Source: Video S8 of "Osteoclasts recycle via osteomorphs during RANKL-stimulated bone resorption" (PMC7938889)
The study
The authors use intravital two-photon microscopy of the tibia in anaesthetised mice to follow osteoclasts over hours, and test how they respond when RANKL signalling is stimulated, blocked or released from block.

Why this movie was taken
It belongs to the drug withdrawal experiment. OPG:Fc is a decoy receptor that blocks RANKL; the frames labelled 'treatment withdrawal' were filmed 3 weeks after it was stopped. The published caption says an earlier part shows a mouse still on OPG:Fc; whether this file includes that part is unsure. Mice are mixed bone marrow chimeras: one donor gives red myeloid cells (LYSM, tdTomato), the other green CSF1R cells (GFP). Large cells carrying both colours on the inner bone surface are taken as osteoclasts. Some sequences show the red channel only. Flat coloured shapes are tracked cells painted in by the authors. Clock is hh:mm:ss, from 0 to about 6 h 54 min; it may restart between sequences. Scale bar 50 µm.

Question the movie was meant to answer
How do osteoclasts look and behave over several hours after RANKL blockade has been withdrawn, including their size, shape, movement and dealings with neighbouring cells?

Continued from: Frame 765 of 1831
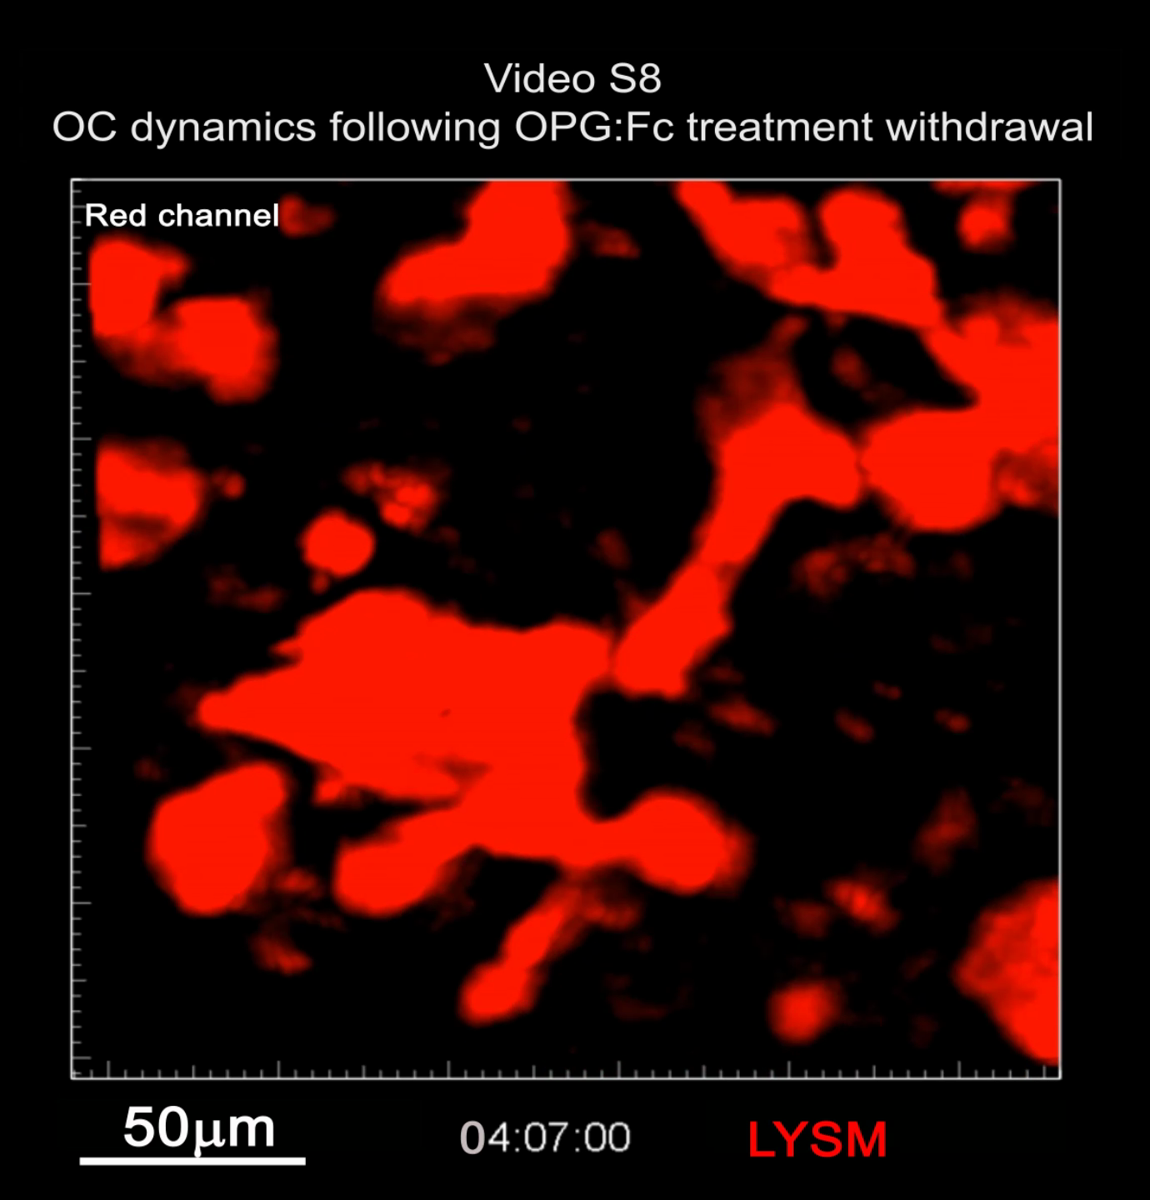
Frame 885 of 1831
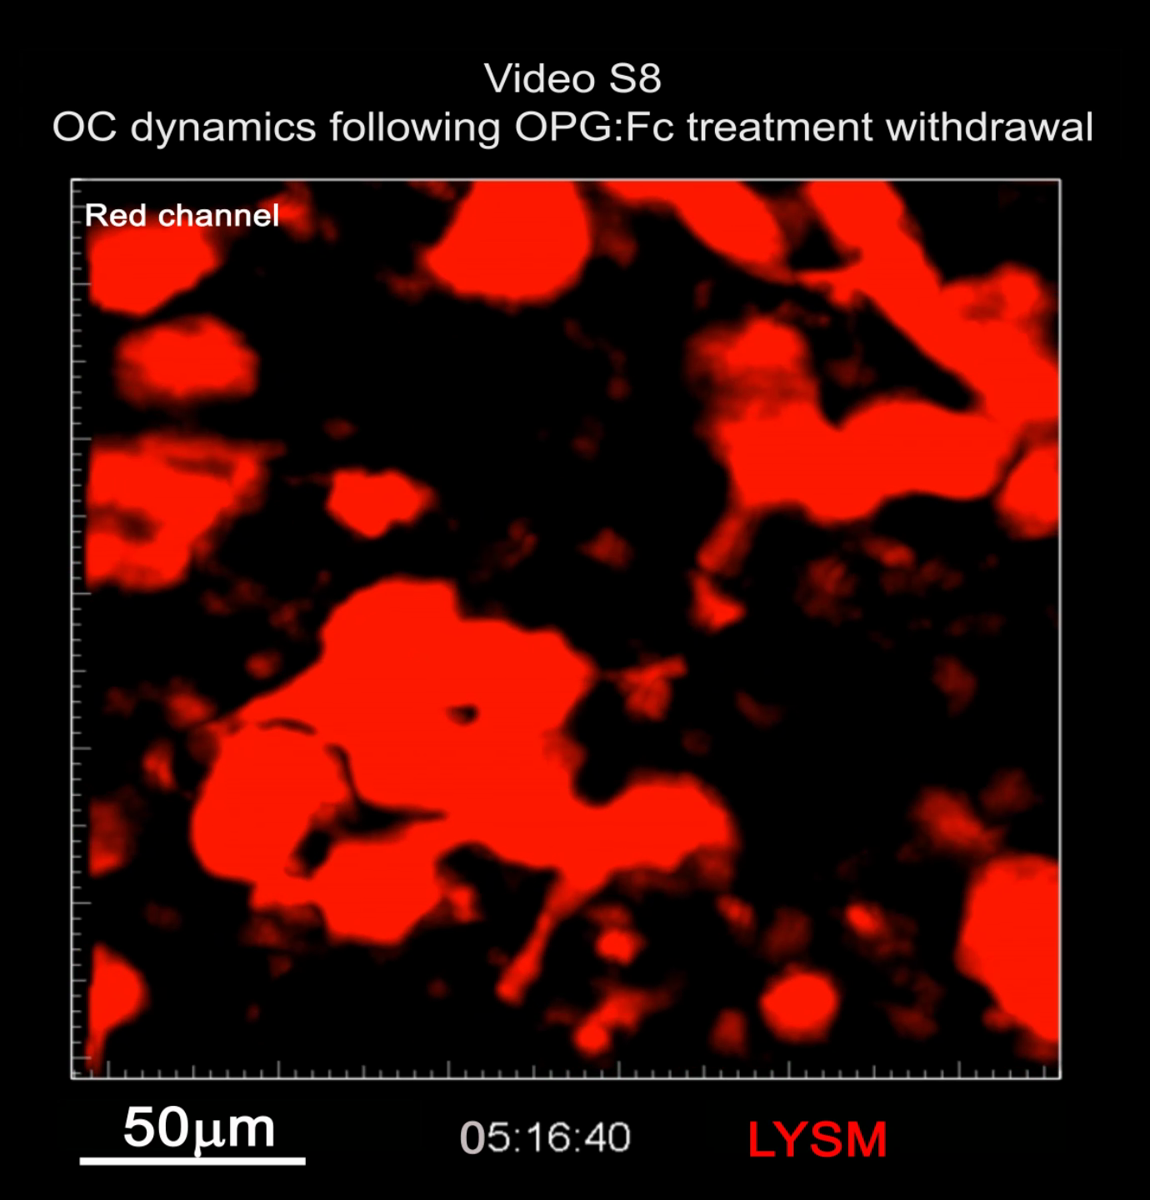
The osteoclasts do exchange partners, as suspected. The upper osteoclast and its large neighbour share a broad body by 4:26, and only afterwards does the old arm to the central osteoclast thin to a strand, marked fission at 4:52. By 5:16 most of the arm has shrunk into a short, beaded remnant on the upper cell, leaving a small scrap near the central one. This sustained sequence makes a depth shift an unlikely cause. Probably the arm's contents were drawn toward the new union as contraction severed the neck. The large neighbour's own join to the long upper osteoclast now weakens too, as a cleft opens between them from about 4:56.

The central network gains cells. The spindle, the body once cut from the lobed cell, joins the network's lower edge, marked "Recycling 2" at 4:37 to 4:39, then dwindles to a thin process as if absorbed. The compact cell beside the network, probably the body left by the 2:26 fission, broadens and meets the lower lobe by 4:52. A narrow cleft still separates it from the central osteoclast, so adhesion there without fusion is possible.

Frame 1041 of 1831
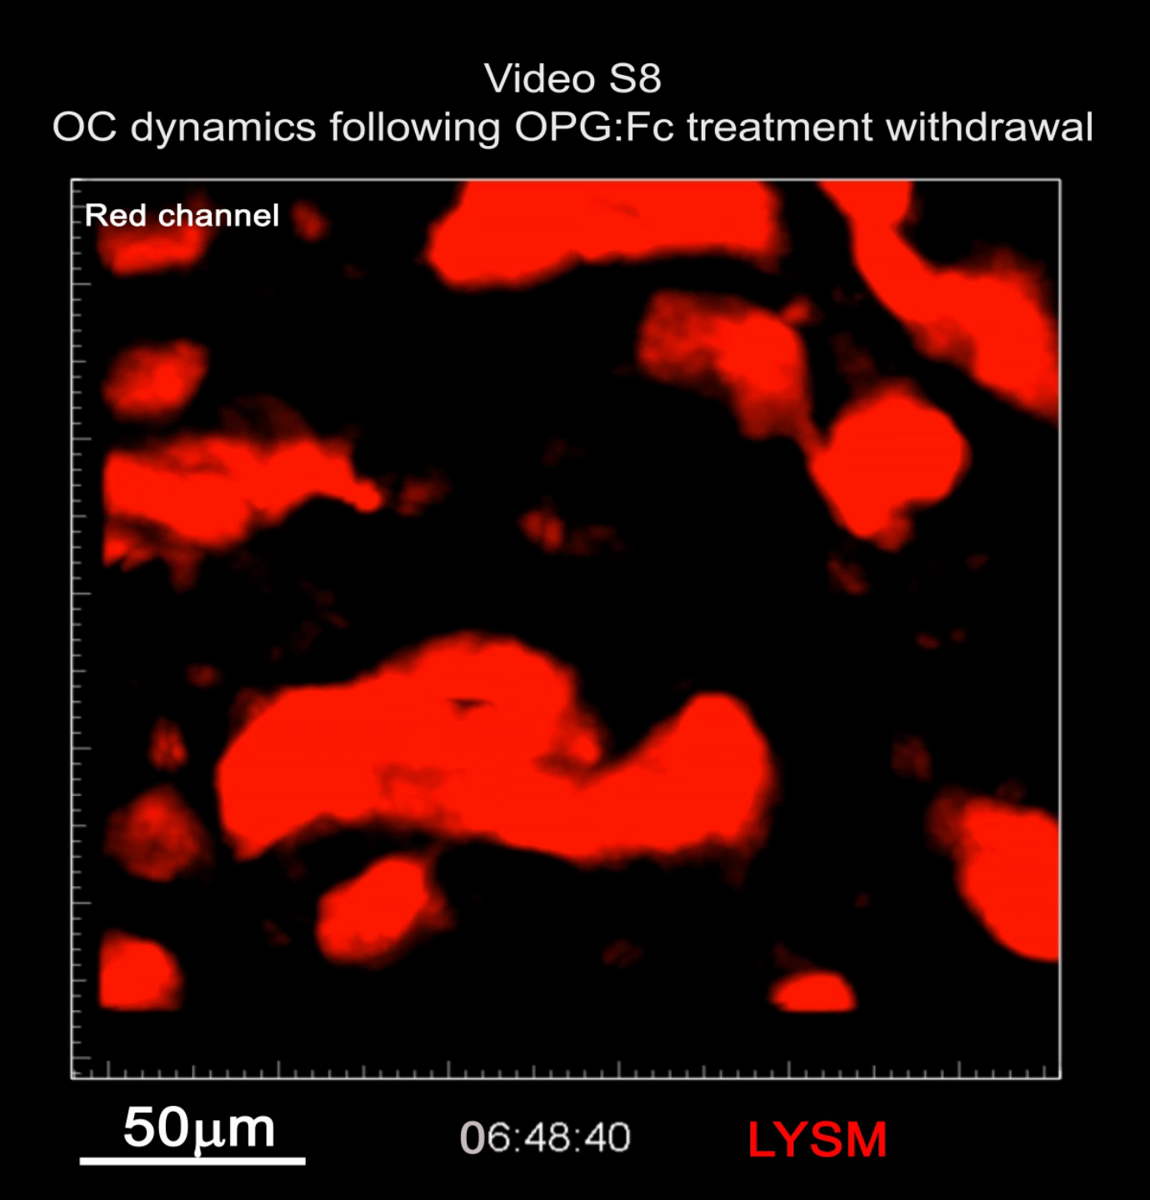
The central osteoclast takes a fission product back while shedding another part of itself. The cleft to the compact cell shortens from 5:35, the authors mark "Recycling 3" at 5:44 while part of it is still open, and by 6:14 almost no boundary remains. Fusion now looks likelier than the adhesion alone I suggested. The lower lobe's link to the network fails between 5:27 and 5:35, marked fission at 5:40 to 5:44; the lobe then loses its side contact and compacts. The network smooths into one elongated body about 125 µm long, probably as shared actomyosin tension evens its outline.

The large neighbour separates fully from the long upper osteoclast by about 5:30 and stays with the upper osteoclast. That union then narrows in turn: the neighbour rounds up, leaving a slim neck by 6:48, without clear fission. Meanwhile, a small rod-shaped cell meets and seems to merge with an unmarked osteoclast nearby, perhaps adding a nucleus, though overlap is possible.

Many dim cells and the spindle's thin process vanish together by 5:35, so a depth shift may explain their loss; the spindle's absorption remains unproven.

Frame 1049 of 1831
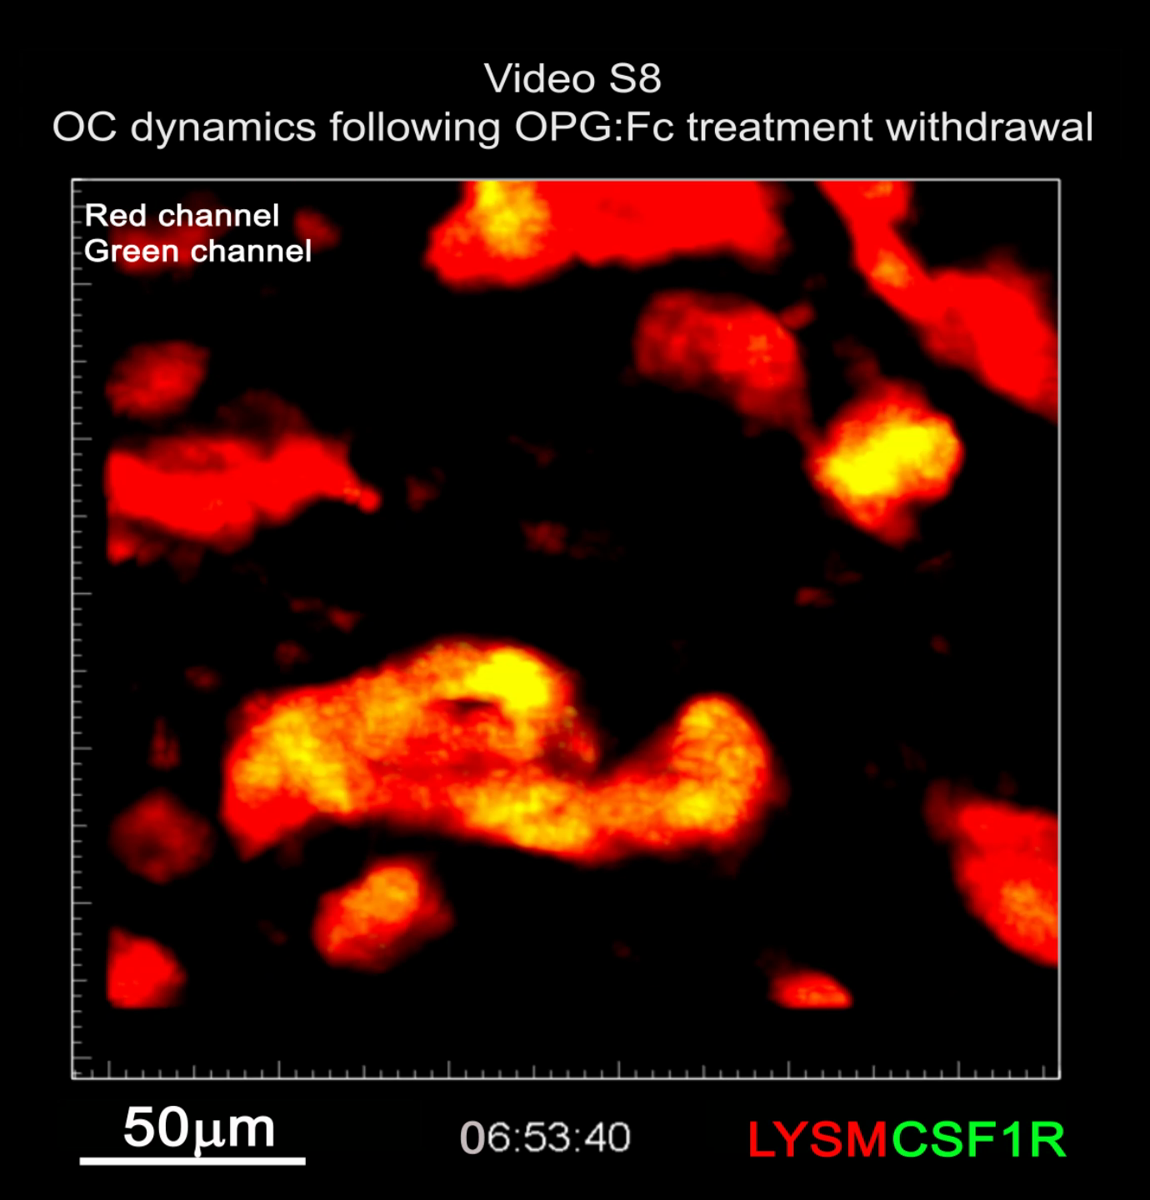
The osteoclasts hold their positions and contacts over these five minutes, and the return of CSF1R-GFP allows a partial check on the earlier joins. The central osteoclast carries tdTomato throughout and GFP over about half its area, far more than the patches of time zero; mixing, expression or display scaling could explain the spread. The central, left-hand and lobed cells each already held both markers at the start, so double labelling now shows that hybrid osteoclasts persist but cannot prove that they fused here.

The lobe released at 5:44 also holds both markers and lies across a clear gap. That fits a living body with hybrid contents, but the lobed cell it came from was already double-labelled, so its markers do not show that it ever shared the network's cytoplasm.

The upper pair is the better test and is less convincing. The upper osteoclast had almost no GFP at time zero, and after hours joined first to the GFP-bearing central cell and then to its neighbour it still has only faint specks, while GFP covers over half of the rounded neighbour. Soluble GFP should spread quickly through a wide opening, so these unions may have been overlap or adhesion, or a brief, narrow fusion. The upper cell is also dimmer in tdTomato, so depth could hide some GFP.

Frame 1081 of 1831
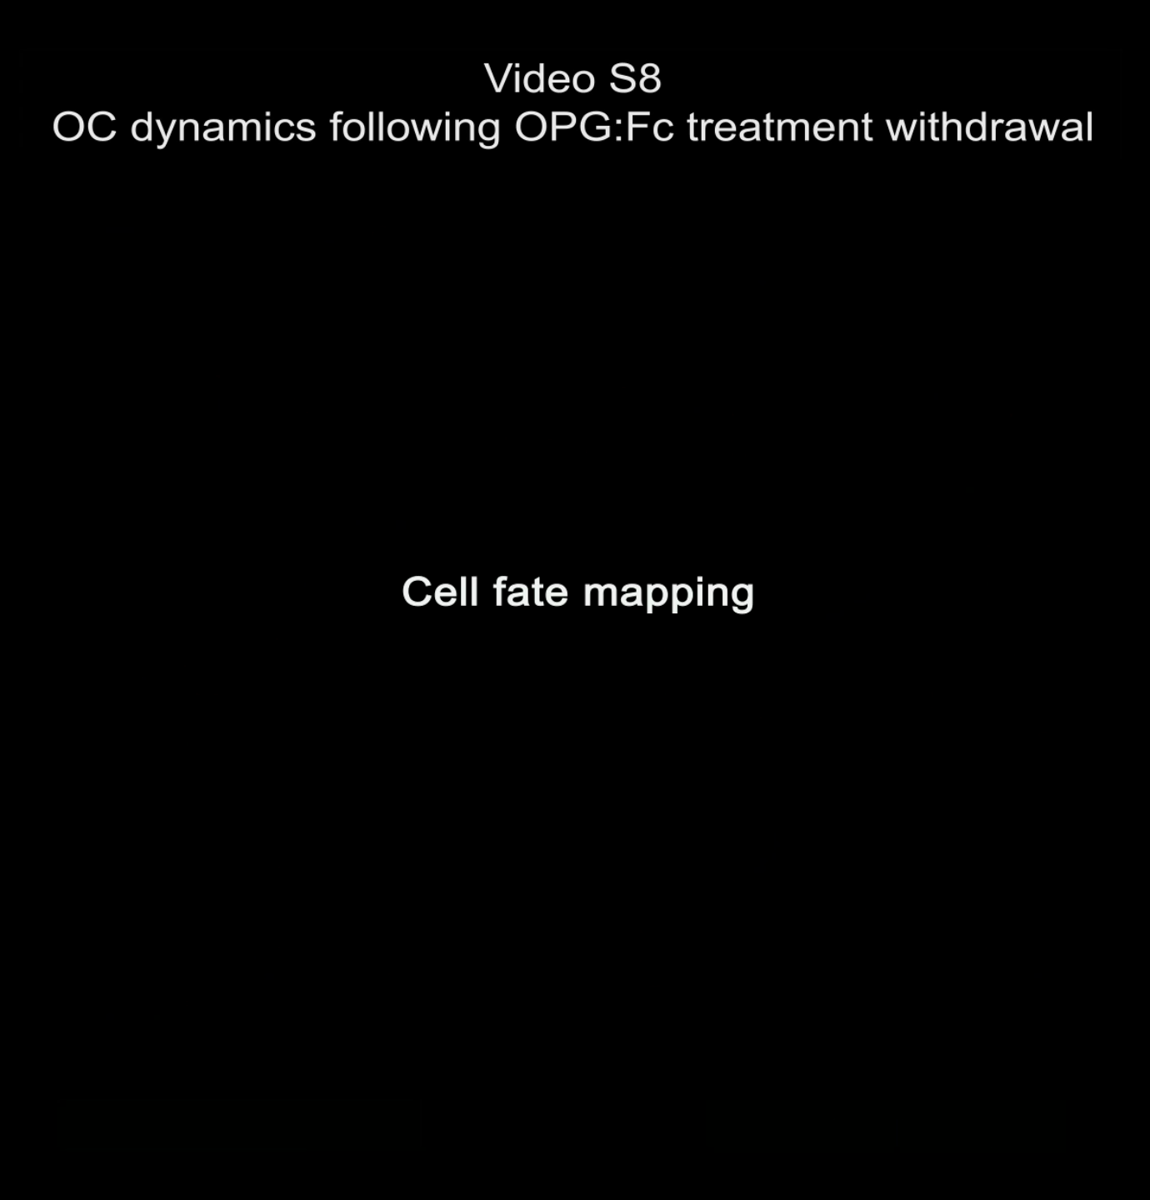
The osteoclasts show no visible change in the last 20 seconds of the recording, which ends at 6:54 with the central hybrid osteoclast still whole and the released lobe still separate. That is expected, because the joins and splits seen here took roughly ten minutes or more. The ending is therefore a snapshot of a population still in exchange, not evidence that remodelling has stopped.

The movie now announces cell fate mapping, with no cells in view, so no new biology can be read here. Following individual cells should probably help test whether bodies released by fission survive and rejoin osteoclasts, as the three "Recycling" labels propose. It may clarify the spindle's uncertain absorption and the doubtful upper union. However, traced identities depend on the authors' judgement of cell borders, so they cannot by themselves prove that cytoplasm was shared. GFP is a more independent test only where one partner began without it, as the upper osteoclast did.

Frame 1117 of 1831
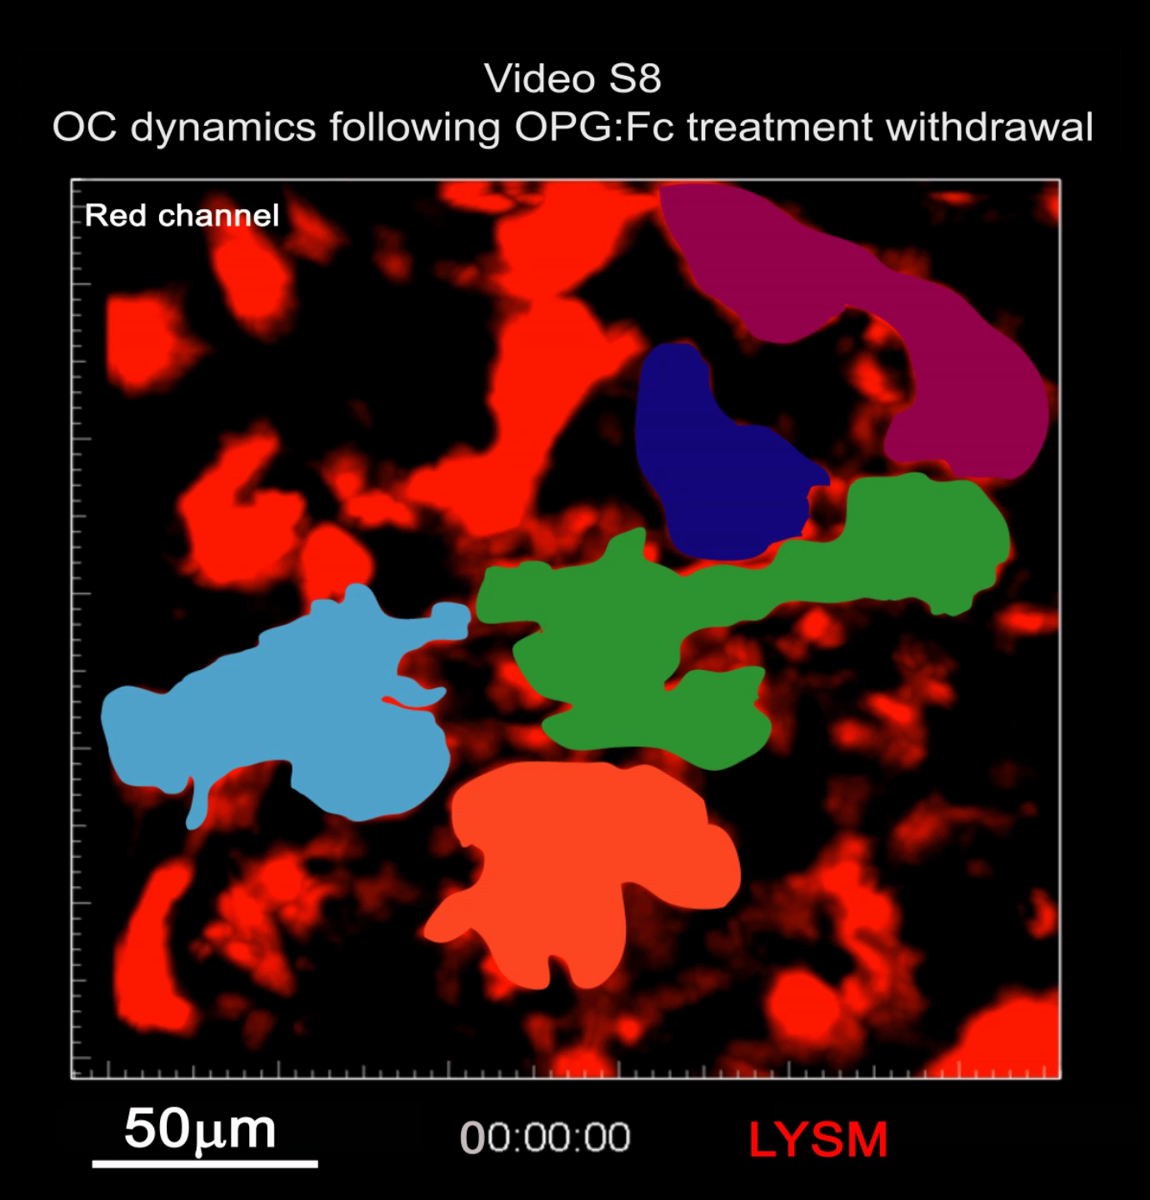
The osteoclasts are back at time zero, in what appears to be the same field replayed, so no new change has occurred. The authors now outline five starting cells, each roughly 50 to 120 µm across. They count the central body, its long bridge and the distant body as one osteoclast, so in their map the split at 22 minutes divides a single cell rather than parting two cells that merely touched.

The osteoclast above the bridge, the long upper one, the large one beside the central cell and the lobed one below all begin as separate units, although some gaps are only a few micrometres wide. Such close packing probably makes partner exchange easy, since a short protrusion can reach a neighbour.

Other large tdTomato cells are left unmarked, so the map follows chosen cells, not the whole population, and its outlines remain the authors' interpretation of saturated borders.

